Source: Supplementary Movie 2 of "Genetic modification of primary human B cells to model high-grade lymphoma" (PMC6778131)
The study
The authors set up a co-culture system in which primary human germinal center (GC) B cells from pediatric tonsil are grown on feeder cells outside the body, so that lymphoma-related genes can be introduced and tested. The feeder line, YK6, was made from human tonsil follicular dendritic cell-like cells, immortalized with TERT, P53dd and CDK4 (R24C).

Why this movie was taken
It is one of five parallel cultures: GC B cells alone, YK6 alone, and GC B cells on YK6, on YK6 expressing CD40 ligand, or on YK6 expressing CD40 ligand and IL21. This one is YK6 alone, with no GC B cells added and without the CD40 ligand or IL21 constructs. Single grayscale panel that looks like transmitted light; no fluorescent marker is mentioned. It is described as running from plating to 132 h after; there are 241 frames, so about 33 min apart if evenly spaced. No clock is printed. Scale bar 50 µm.

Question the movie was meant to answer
What do the feeder cells look like, and how do they behave over several days, when cultured by themselves?

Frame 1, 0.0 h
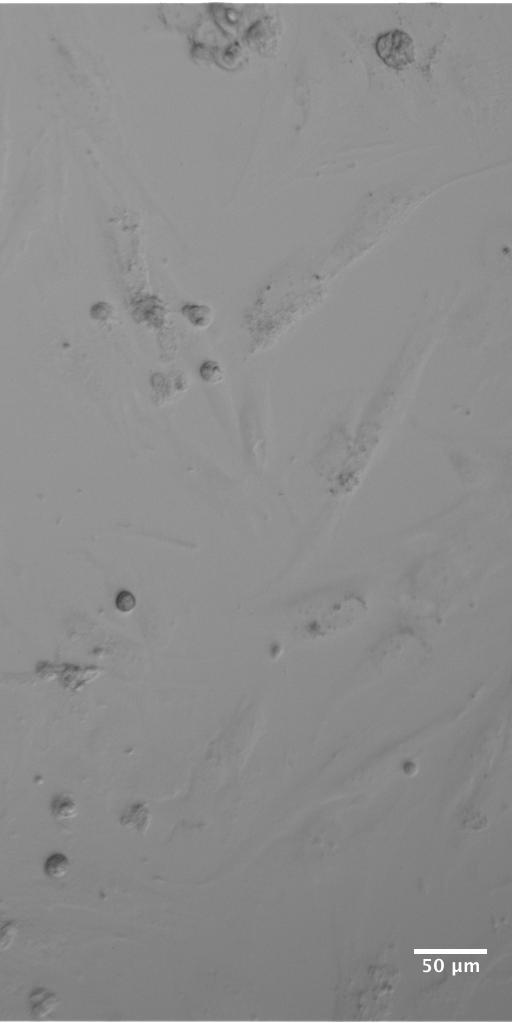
YK6 cells are stromal cells derived from tonsil follicular dendritic-like cells, the kind of cell that in a germinal center forms the scaffold B cells crawl over and gives them adhesive contacts and survival signals. Three genes keep the line going: TERT maintains telomeres, P53dd blunts p53-driven arrest and death, and CDK4 (R24C) resists p16 inhibition. With no B cells, CD40 ligand or IL21 construct, this culture tests what the stroma does by itself: whether it stays attached, moves, divides or dies. It is the baseline for separating feeder behaviour from B-cell behaviour in the co-cultures.

The YK6 cells are already adherent and spread, so they probably settled before imaging began. They are so flat that they barely contrast with the dish; several are spindle-shaped, some stretching roughly 200 µm into long, thin processes, with granular cytoplasm that probably holds vesicles and organelles around the nucleus. The layer looks sparse, though very thin cells could fill some apparent gaps.

The scattered round bodies, many about 15 µm across and one about 25 µm, could pass for lymphocytes, but none were added. They are probably loosely attached, dying or dead feeder cells and fragments; the largest might be a rounded, dividing cell. Later frames should help tell these apart.

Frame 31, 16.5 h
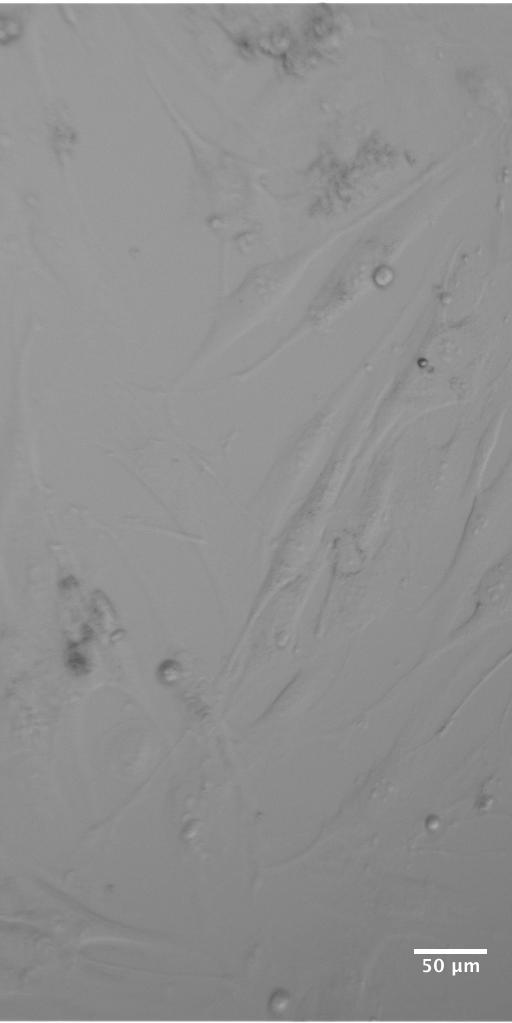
The YK6 cells are moving and organising into an aligned stroma. Spindle cells shift and re-extend between time points, and from about 8 h they gather lengthwise into a loose, parallel bundle that is clear by 13.8 h, leaving the area beside it thinly covered. Elongated fibroblast-like cells commonly align this way through actomyosin-driven crawling and contact guidance by neighbours; that is probably the mechanism here. More cells are visible in the bundle, but no feeder rounds up and splits in this interval, so migration, or a focus change revealing thin cells, may explain it.

The largest round body did not divide as I had suggested it might: it is already drawn out at 0.6 h and then remains an irregular granular patch. It may be debris, or a loosely held cell flattening with its granules around the nucleus. The smaller spheres stay round and shift only slowly. One remains beside a spindle cell from about 5 h and moves with it, suggesting feeders passively carry or tug attached remnants. Such movement in co-culture need not mean B cells are crawling.

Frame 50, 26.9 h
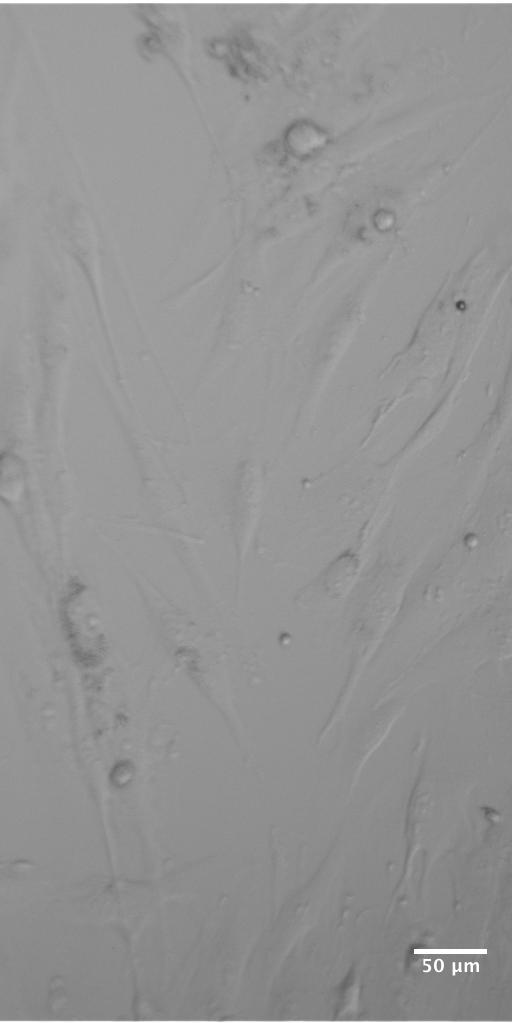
The YK6 stroma is proliferating as well as crawling: a spindle cell in the bundle divides. It is elongated at 20.4 h, a sphere about 30 µm across at 20.9 h, held by long beaded retraction fibres, and by 21.5 h two smaller cells lie end to end along the old axis, joined by a thin bridge. They respread and draw apart through 23.7 h. The fibres keep the mother's footholds, so both daughters re-enter the bundle; CDK4 (R24C) presumably helps such cells keep cycling.

Outside the bundle, a flat feeder rounds to about 34 µm at 17.1 h, is three-lobed at 17.6 h, forms two blebbing patches at 18.2 h and flattens by 19.2 h. This is probably a second division, so blebbing here need not mean death.

The tight bundle loosens from about 22 h, and long cells on the opposite side form a second stream at a different angle, so alignment is local and reversible. The sphere carried by a spindle cell travels out until about 22 h and then partly returns beside the same granular patch, which strengthens the case for passive transport. From about 25 h a body nearly 30 µm across stands up beside another granular cluster; mitotic rounding and detachment both remain possible.

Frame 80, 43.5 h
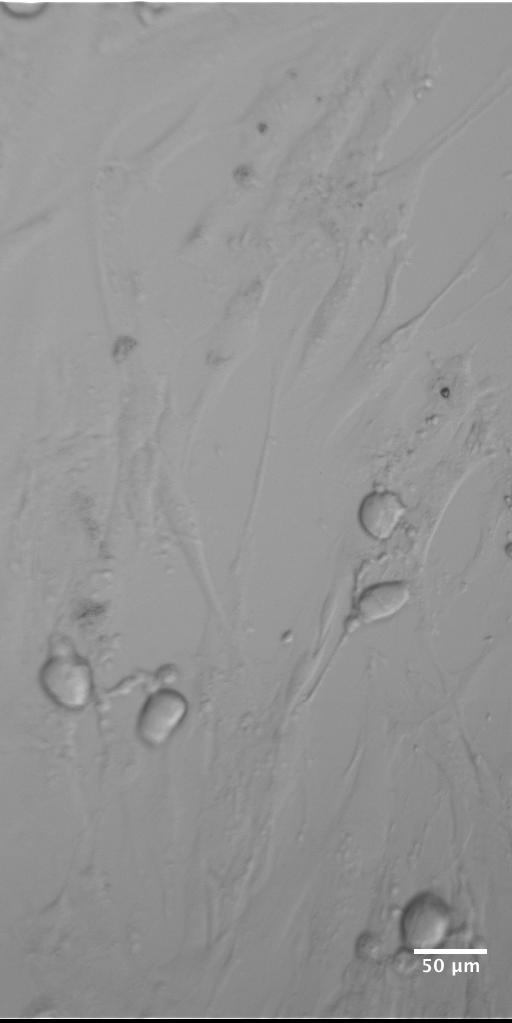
YK6 feeders now round, bleb and respread one after another, a sequence that fits mitosis. The body at 26.9 h has flattened into its granular patch by 27.5 h. The feeder carrying the small sphere retracts at 28.1 h, rounds to nearly 40 µm at 28.6 h and is flat by 29.2 h. At 34.1 h another feeder is a sphere about 37 µm across; at 34.7 h two blebbing bodies some 60 µm apart replace it, and both flatten by 35.8 h. The clearest case is at 41.2 h: a sphere carries a straight bar across its middle, probably the metaphase plate, then bulges at one end, becomes two blebbing halves at 42.4 h, and by 43.5 h leaves two flat areas end to end.

Other cells stay round longer. In the bundle, a sphere about 30 µm across persists from 39.6 h while its neighbour flattens by 41.2 h, and by 43.5 h about five thick bodies of 30-40 µm sit on a still-spread layer. Delayed mitosis or weak attachment could hold them round. With no lymphocytes added, they are most likely feeders. A focus change at 39.6 h makes them stand out, but the first appear at 38.0 h.

The drawn-out "debris" I described brackets a clear oval by 35.2 h, so it is probably granules around a living cell's nucleus.

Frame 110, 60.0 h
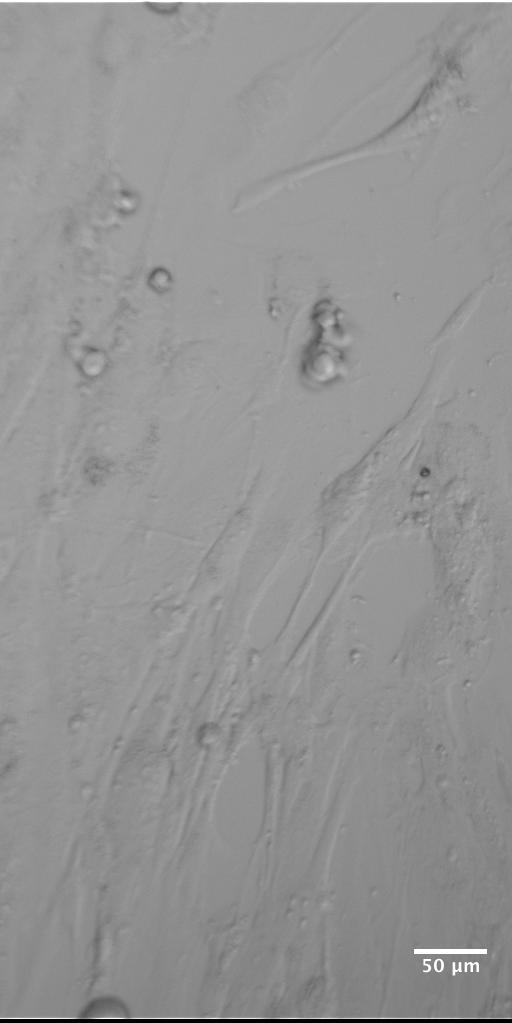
The YK6 layer now holds two kinds of rounded cell. Some persist: the bundle's sphere, round since 39.6 h, keeps its size until 52.8 h and then flattens into the bundle at 53.4 h. To its left, two or three more jostle and change from spheres to teardrop and notched forms, until the last has gone from the centre by 53.9 h. That is far longer than the rounding of the feeders that divided earlier. Weak adhesion could explain it, or stalled mitosis ending in slippage, in which cells leave mitosis without properly separating their chromosomes [PMC7098889]; unmarked nuclei cannot decide. Because the touching pairs at 46.2 and 51.7 h include these long-lived bodies, contact alone does not show division.

Others round briefly. A spindle rounds at 51.2 h, breaks into branching blebs at 52.3 h and is flat by 54.5 h. Later, a flat feeder contracts at 57.2 h into a sphere a little over 40 µm across; the dark bar inside it at 58.9-59.4 h is probably the metaphase plate. By 60.0 h it is a blebbing, two-lobed body, best read as mitotic exit rather than death.

Spread cells meanwhile re-form a lengthwise bundle, and above it one feeder extends to about 180 µm, so rounding has not spread through the stroma.

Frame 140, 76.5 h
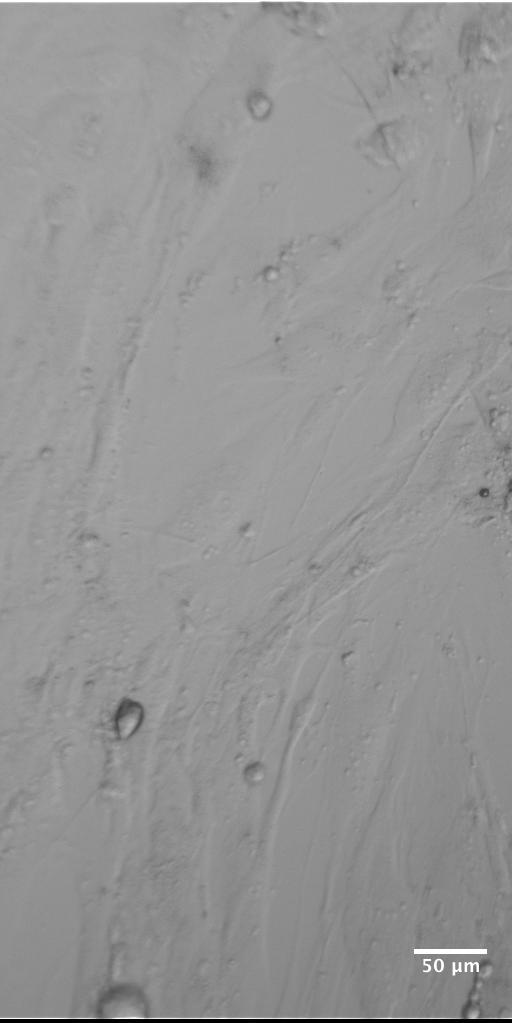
YK6 feeders complete mitosis and respread while the stroma keeps crawling. The feeder that was two-lobed at 60.0 h becomes one rounded body beside flattened, beaded cytoplasm at 60.5 h and a spread granular patch by 61.1 h. It therefore survived, but I cannot tell two thin daughters from a failed furrow. A bundle spindle gives a clearer case: it is a sphere about 25 µm across at 61.1-61.6 h, two-lobed at 62.2 h, two touching bodies of about 15 µm at 62.7 h, and spreading at 63.3 h, so division is likely. Near the lower left, a feeder contracts at 64.4 h, stays about 40 µm across until 66.0 h, dents, blebs in several lobes at 67.1 h and is flat by 67.7 h. Another is round only at 70.4 h, among long retraction fibres. Both fit mitosis, with daughters too flat to separate. By contrast, a sphere at the bottom edge persists throughout, too long for normal mitosis if it is one cell.

A dense patch, probably a feeder's perinuclear region, travels about 170 µm between 62.7 and 76.5 h (roughly 12 µm/h) with a small sphere alongside, again suggesting passive transport. The long upper feeder retracts by 68.2 h, while the central bundle swings to a shallower angle.

From 75.9 h, a new compact, angular body could be a contracting or dying feeder.

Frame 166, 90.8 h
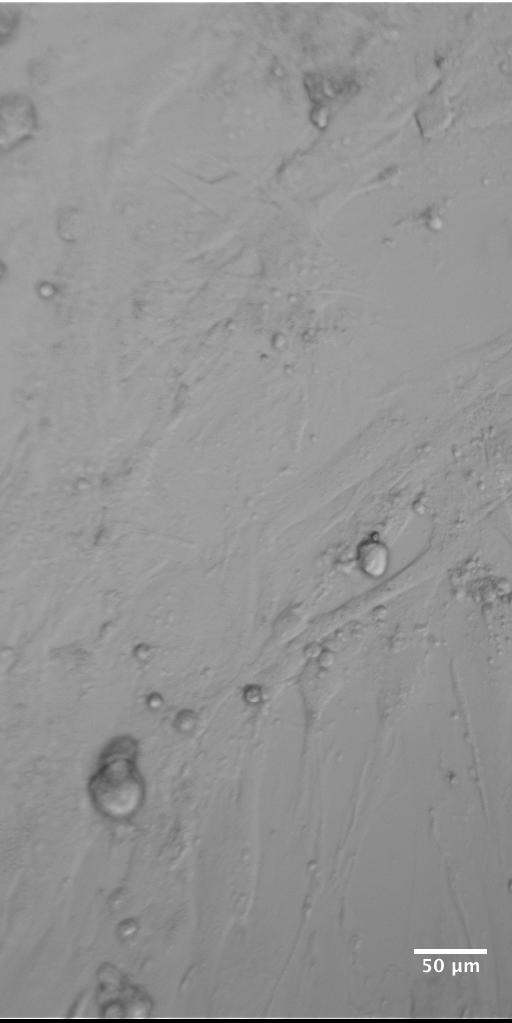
YK6 feeders keep rounding and respreading, but some now contract and stay compact. The feeder that carried the dense patch and small sphere contracts at 80.3 h to about 50 µm, is notched at 82.0 h, blebs at 82.5 h and is flat by 83.1 h. Another rounds within branched retraction fibres at 84.7 h, forms blebbing strips at 85.2-85.8 h and is nearly flat by 86.9 h. Both fit mitosis, although no daughters are resolved. In the bundle, a spindle contracts from 87.5 h into a sphere about 22 µm across; the dark granule on it at 90.8 h is a bead that already lay beside it, not a bleb. At the lower right, two touching spheres follow a single polygonal cell between 83.1 and 84.7 h; they may be daughters or two neighbours.

The long-lived bottom sphere bursts into blebs at 85.2 h, shrinks to a small dense ball on a tail roughly 100 µm long by 86.4 h, and collapses into a blebbed mass at 88.0 h. Death is likely, with the tail a remaining attachment.

The compact angular body stays unspread for about 11 h, favouring arrest or death. At 86.9 h a sphere nearly 40 µm across abuts it while the tailed cell is still visible, so this is a different cell; with nothing there at 86.4 h, it probably drifted in. Nearby 10-15 µm spheres are probably shed fragments, not lymphocytes.

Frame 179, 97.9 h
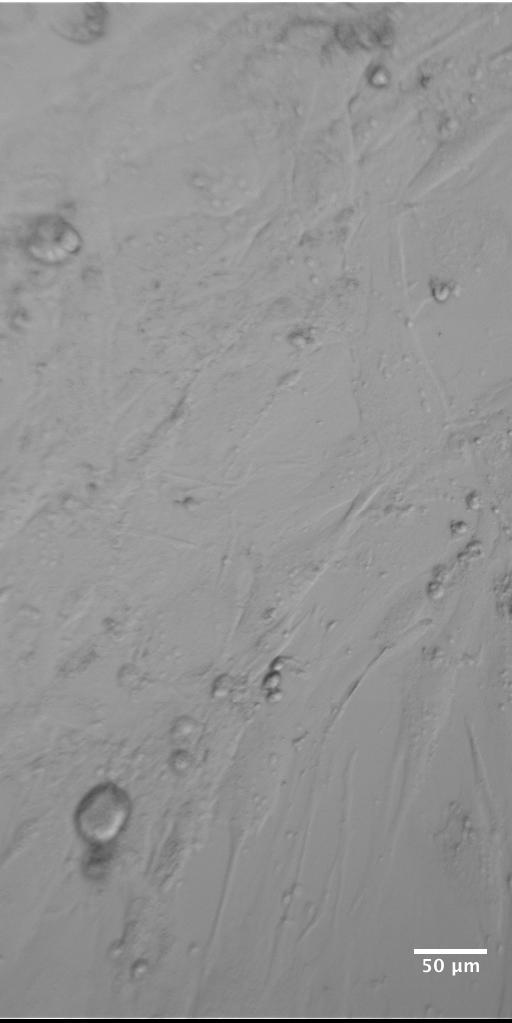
The YK6 stroma keeps turning over its adhesions: some feeders round and flatten again within hours, while a few stay round. The bundle's compact cell is spread again by 91.3 h with the dark bead still on it, so it was living; I see no second cell. In the upper middle, a feeder about 40 µm across stands up at 91.9 h among retraction fibres, has a ragged edge at 93.0 h and has spread into a granular patch by 93.5 h. This fits mitosis better than detachment, though daughters are not resolved. At the upper right, a feeder contracts at 91.9 h, stays compact until 94.6 h and then loosens.

The large sphere and its lobe behave differently. The lobe shifts from above the sphere to below it while the two stay together, as if a pair held more firmly to each other than to the layer is rolling. Their persistence argues against normal mitosis. Near the left edge, another round cell, about 30 µm across, drifts along without flattening; by 97.9 h one side is dark and granular and the other carries bulges, possibly early death.

The bundle loosens into separate spindles, and small beads gather among them, probably debris swept along by crawling cells.

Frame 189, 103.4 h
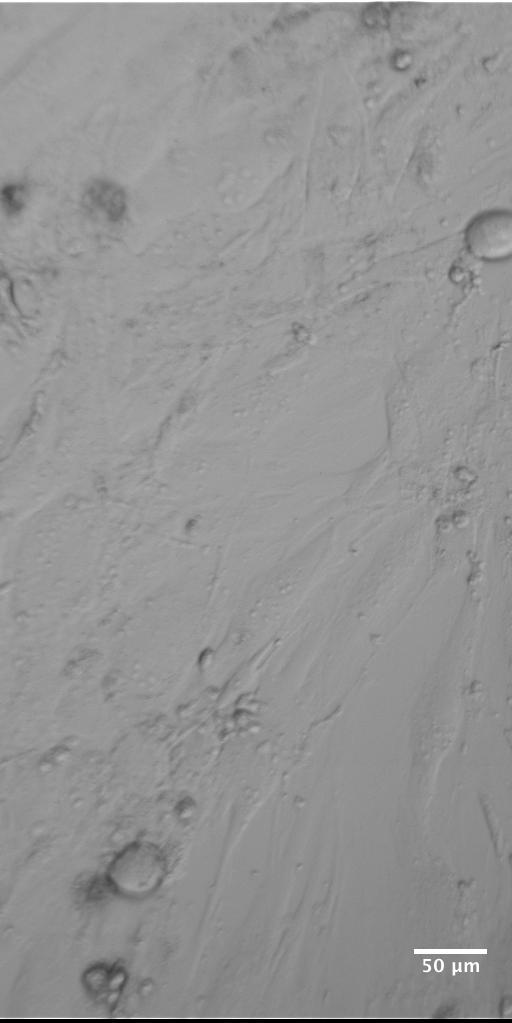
The YK6 layer stays adherent and motile, while its rounded cells differ in fate. Near the left edge, the round cell with bulges collapses between 97.9 and 99.0 h into a dense granular clump that moves but does not flatten, so it is probably dead or dying. The large sphere and its lobe instead travel about 45 µm together as the lobe swings from below to beside the sphere, strengthening the rolling-pair reading. The sphere keeps its size, but between 102.3 and 103.4 h its smooth edge turns ragged and its surface pitted. Cortical blebbing, perhaps early death, is possible; renewed attachment or a focus shift could look similar.

At the upper right, a smooth sphere about 40 µm across, with granules at its side, lies in view by 100.1 h, after a dark rim shows at the edge at 99.6 h, then heads back toward the edge. It therefore probably drifted in as a loose feeder; I see no cleavage. A compact, lobed body appears near the bottom at 102.9 h, more like contraction or blebbing than proven division.

Around these cells, spindles keep sliding and dragging beads, so their loosening has not become general detachment.

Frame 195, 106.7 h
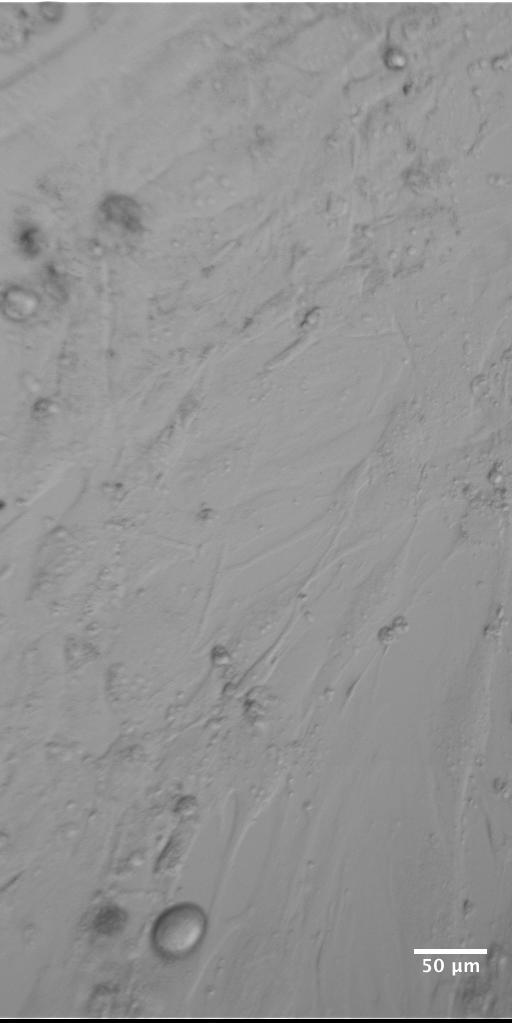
The YK6 layer keeps remodelling, and its persistent large sphere looks more like a living feeder than a dying one. Its ragged edge smooths by 104.0 h, against my suggestion of early death, and the body then goes from round to pointed at 106.2 h and oval at 106.7 h without shrinking. Such changes could come from cortical actomyosin contraction or from uneven pulling by residual adhesions. I also overstated its bond to the lobe: they begin to part at 105.0 h, and by 106.7 h the sphere has moved about 50 µm, leaving the granular lobe behind. They are therefore probably separate bodies rather than dividing daughters. Beside their former contact, an elongated granular cell body becomes clearer.

The upper-right sphere slides along the edge with its attached granules, and both are gone by 105.0 h, so they drifted out of view or detached. The lobed body at the bottom loosens into a diffuse granular cluster by 106.2 h, through respreading or fragmentation. At the left edge, another round body, about 25 µm across, moves into view. The surrounding stroma remains spread.

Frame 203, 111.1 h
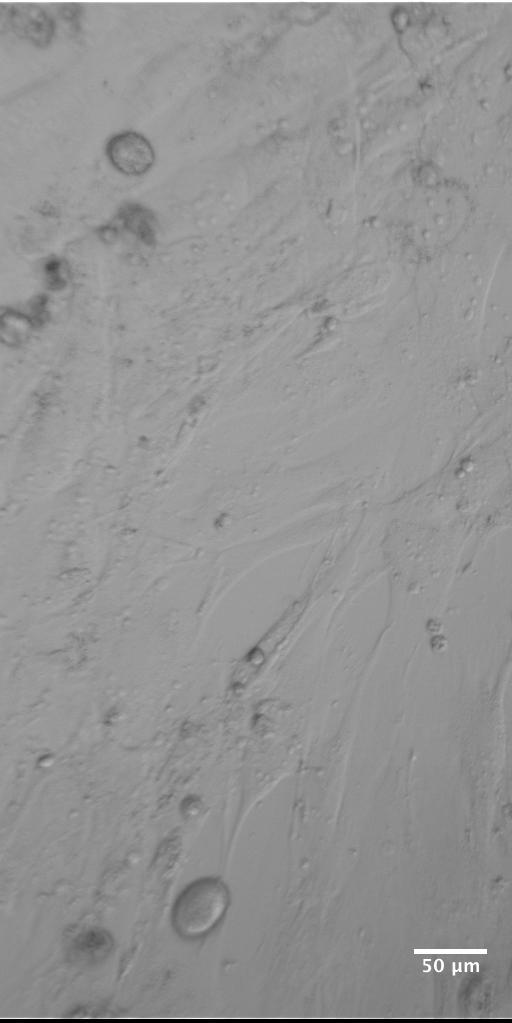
The YK6 layer keeps crawling and carrying its loose material, with the persistent large sphere still weakly held rather than respreading. That sphere is nearly round at 108.3 h and a tilted oval about 45 µm long by 111.1 h, with a smooth edge and no cleavage furrow. The granular lobe moves the other way, widening their separation from about 50 to 80 µm, which supports my correction that they are separate bodies.

In the bundle, a spindle's body becomes thicker and better outlined, with a dark granule now over it, so it may be contracting. A pair of beads travels about 30 µm and turns without separating, probably on a crawling feeder. At the upper left, granular bodies gather into a chain and a small sphere joins the lobed body, suggesting debris swept together by cell movement.

Above them, a granular body about 32 µm across appears between 110.5 and 111.1 h. With no visible retraction fibres or cell body there beforehand, a detached feeder drifting in seems likelier than mitotic rounding, though a very flat cell could have been missed.

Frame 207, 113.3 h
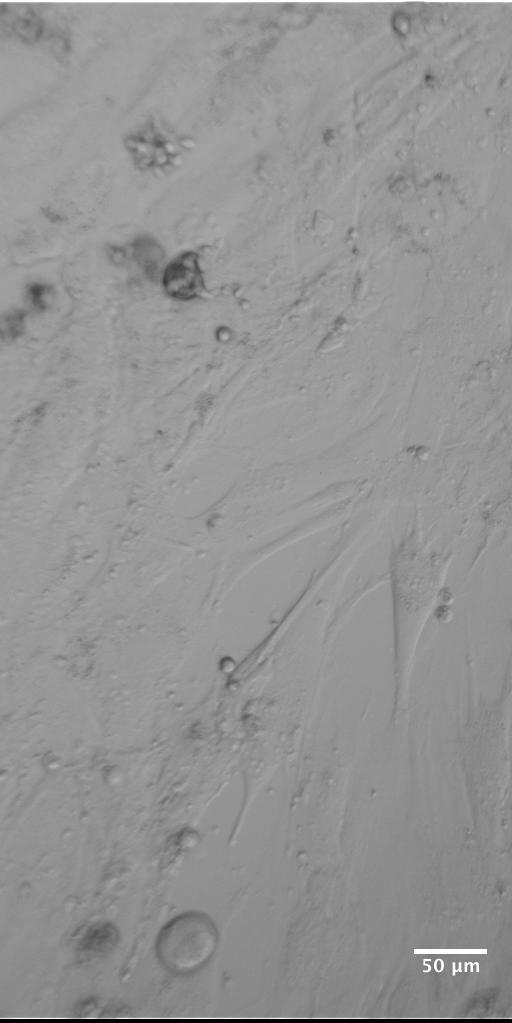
Two YK6 feeders at the upper left now behave like cells dying one by one, while the surrounding stroma stays spread. The granular round cell bursts into large blebs by 111.7 h, pulls into a lobed form at 112.2 h, blebs again and is a loose cluster of small beads by 113.3 h. Repeated blebbing followed by break-up is typical of apoptosis, in which caspases activate ROCK and actomyosin contraction. P53dd does not block p53-independent death. Feeders leaving mitosis in this culture also bleb, but they usually flatten within about an hour; this cell has not respread 1.6 h after blebbing began, so death is the better reading without being certain. Whether it drifted in or rounded in place remains open.

Below it, a flat feeder pulls into a roughly 55 µm wedge by 111.7 h and a dense body about 28 µm across by 113.3 h, leaving retraction fibres and beads on one side. It was therefore attached there; darkening without a cleavage furrow suggests early death, but is not yet decisive.

The persistent sphere alternates between oval and round, perhaps by tumbling. Beside the bead pair, a granular feeder becomes sharply outlined as a long triangle, supporting passive transport.

